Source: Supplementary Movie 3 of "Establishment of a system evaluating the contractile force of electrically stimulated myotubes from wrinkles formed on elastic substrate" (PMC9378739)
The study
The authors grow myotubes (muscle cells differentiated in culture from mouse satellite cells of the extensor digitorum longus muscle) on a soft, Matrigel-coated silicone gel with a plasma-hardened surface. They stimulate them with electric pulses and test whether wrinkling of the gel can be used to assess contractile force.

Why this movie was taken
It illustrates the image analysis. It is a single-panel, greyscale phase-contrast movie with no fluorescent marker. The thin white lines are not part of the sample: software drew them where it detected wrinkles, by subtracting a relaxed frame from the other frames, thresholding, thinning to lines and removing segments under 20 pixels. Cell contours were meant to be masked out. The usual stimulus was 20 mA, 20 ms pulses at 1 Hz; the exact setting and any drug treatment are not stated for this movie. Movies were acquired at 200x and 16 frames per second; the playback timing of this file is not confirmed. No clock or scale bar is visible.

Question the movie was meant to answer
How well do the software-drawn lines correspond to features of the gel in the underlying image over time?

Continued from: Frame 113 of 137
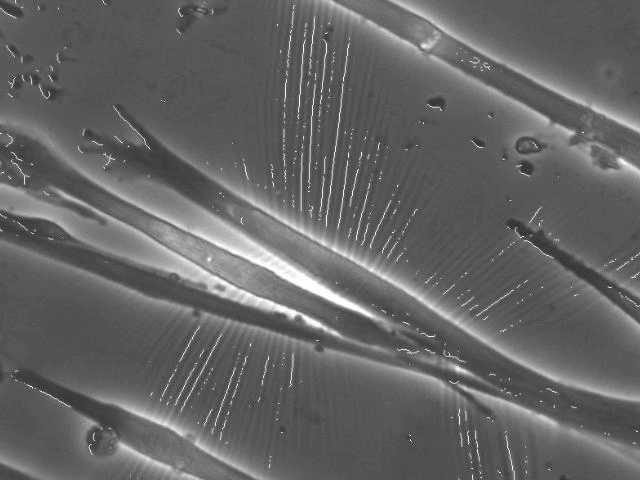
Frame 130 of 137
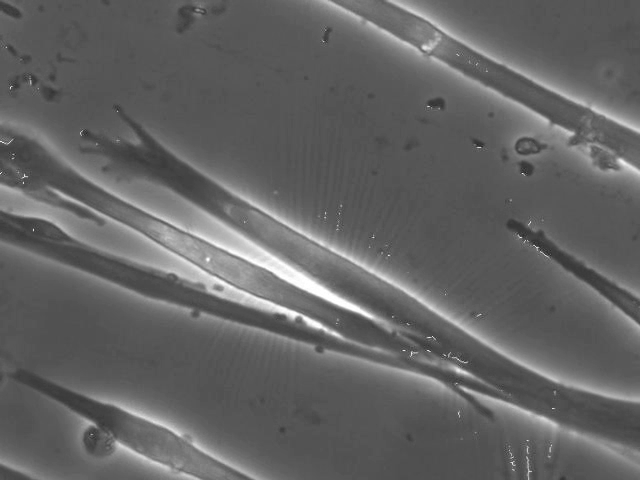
The myotubes complete the seventh twitch, rest, and begin an eighth. At frame 116 ridges facing the right-hand myotube and beyond the lower-left one are more fully traced than early in the twitch, while those at the lower right lose traces, although the lower-right ridges are among the best traced at onset. By frame 119 the upper fan is nearly flat, but the ridges facing the right-hand myotube linger, and the lower-left myotube remains displaced while the bundle's upper-left half has almost returned. This uneven order has recurred, so the cells probably differ in how quickly they release force, perhaps through calcium handling or maturity, though local gel mechanics could contribute.

The gel is flat by frame 121 and almost line-free at frames 124 and 127, so it returns to its reference state. By frame 130 faint ridges fan from both flanks again, only 18 frames after the last onset. The previous five intervals were each 19 frames with the ridges caught at nearly the same stage, so a steady drift cannot explain this; either the pulse came a frame early or one frame is missing from the recording. Most of these new ridges are untraced, while the bundle's junction and right-hand tip are marked.

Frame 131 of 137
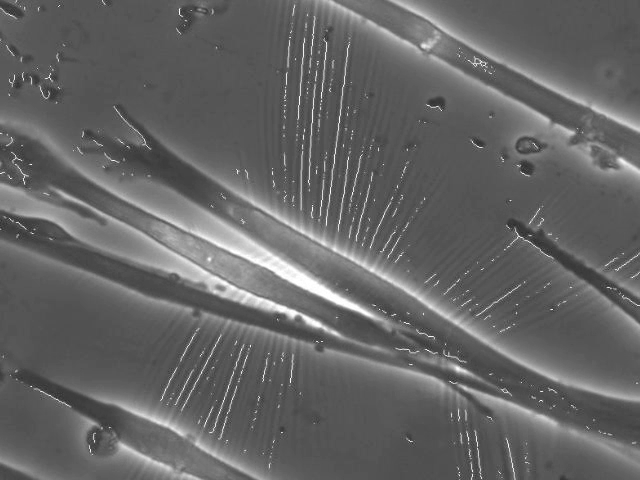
The myotubes drive the eighth twitch from threshold to strong contraction in one frame, with ridges about as long and dark as at the same stage of earlier twitches, so eight twitches bring no visible fatigue. Cross-bridges are probably still being recruited while calcium is high. The bundle again shortens toward its middle: its upper-left half moves toward the junction, and features near the junction move back to meet it, repeating the seventh twitch. The lower fan, faint and confined nearer the middle at onset, now spreads toward the upper-left ends, so compression probably passes the buckling threshold there later.

Traces follow the strong ridges on both flanks well, but the clear ridges in the bright gaps and along the bundle's halo remain unmarked. Near the lower right, ridges closer to the junction appear and gain lines while the best-traced onset ridge loses its line, repeating the sixth twitch. The gel itself changes here: that ridge flattens slightly as its neighbour deepens, so the switch reflects a redistribution of compression rather than random tracing noise.

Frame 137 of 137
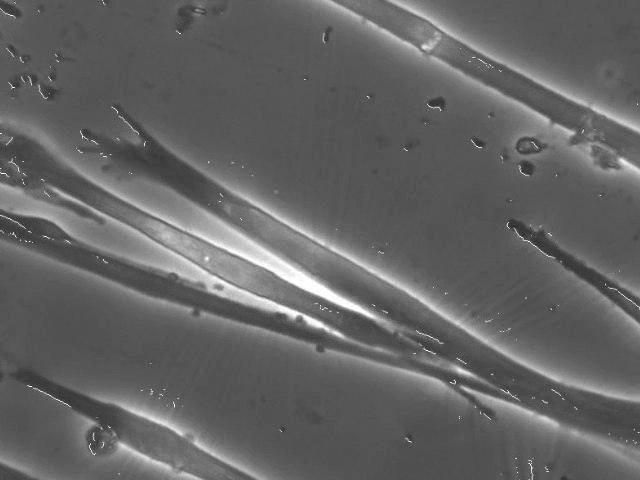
The myotubes hold the eighth twitch through about frame 134, then relax, and the movie ends just before full rest. The upper fan is strongest around frame 133, when ridges facing the right-hand myotube are also most fully traced; those beyond the lower-left myotube gain their longest traces only at frames 134 and 135, so that cell probably peaks later. Traces thin at frame 135, and by frame 137 only faint ridges remain, probably as SERCA clears calcium, cross-bridges detach and the gel recoils. The lower-left myotube is then still displaced while the bundle's upper-left ends have almost returned, so its late release is reproducible. Comparable late relaxation at frames 5 and 137, seven twitches apart, gives a mean period of about 18.9 frames.

The upper fan's traces collapse between frames 135 and 136 although half its ridge contrast remains. By frame 137 more than nine tenths of the drawn lines mark debris, cell edges and the junction. Tracing thus locates strong wrinkles well, but total line length under-reads weak tension and includes displacement.

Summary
These fused, multinucleated myotubes convert each stimulus into a brief pull on the gel. In muscle generally, depolarisation releases stored calcium, myosin pulls on actin, and SERCA then clears the calcium; none of these steps is imaged here. Adhesions pass the force to the gel, whose stiff skin buckles into ridges fanning from both flanks of the bundle.

The movie opens during one contraction, and seven more begin near frames 17, 36, 55, 74, 93, 112 and 130. The first five intervals are 19 frames each and the last is 18, through an early pulse or a missing frame. Nineteen frames is 1.19 s at 16 frames per second, so that rate and 1 Hz pacing do not both fit. Fans appear within one frame, approach full strength one or two frames later, hold about three frames and flatten over several more. Activation thus seems faster than relaxation, although gel recoil may contribute. The gel beside the bundle flattens at each rest (frames 66, 111). Peak ridge contrast in the upper fan varies by only about 6%, so there is no visible fatigue or accumulating tension.

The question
The lines correspond well to strong wrinkles, but not to all wrinkles. Compared with the paper's line-free copy of the same recording, about 99% of line length on open gel lies on a ridge crest at strong contraction (frames 1, 18, 56, 94, 131). Lines cover only roughly 45% of the crest length there, about 15 to 20% at onset (frame 36) and about 10% in late release (frame 137); these figures depend on how faint a ridge is counted. Ridges in the bright gaps and halos are missed throughout. Lines also mark debris, tips, cell edges and interiors: these supply roughly 35 to 45% of the total at strong contraction, more than half at onset and over 90% in late release. At rest almost none are drawn (frame 111), apart from brief flickers when the whole field shifts slightly (frames 49, 69, 73, 108). Total length therefore jumps at threshold, saturates near the peak (frames 75–76) and includes displacement. In other cells, wrinkle length rises almost linearly with traction [PMC9010416]; without force measurements here, that cannot be tested.

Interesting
First, release is staggered: ridges facing the right-hand myotube fade about one frame later than the upper fan, and the lower-left myotube is still displaced when the bundle's upper-left ends have almost returned (frames 81, 119, 137). That cell probably relaxes later; near the right-hand one, calcium handling, maturity or gel mechanics could differ. The pattern is fairly certain, its cause is not. Calcium imaging with bead-based traction mapping would separate these.

Second, the bundle shortens toward its middle: the upper-left half moves toward the junction, and features near the junction move back to meet it (frames 112–113, 131). Shortening is about 2% across the middle, where the fans arise, and smaller toward the upper-left ends. Debris beside the right-hand myotube is not drawn in; it shifts slightly away from the bundle with the surrounding gel. Confidence is good for the directions, moderate for the local amounts; tracking labelled sarcomeres and embedded beads would test them.

Third, faint ridges near the lower right persist at rest in the same places (frames 73, 111), deepen at onset, and the outermost ones flatten again at full contraction. They could report resting tension or permanent creasing; their presence is clear, their cause open. Blocking myosin with para-nitroblebbistatin, then removing the cells, would help: ridges that vanish with the drug indicate active tension, while those surviving cell removal indicate creasing.

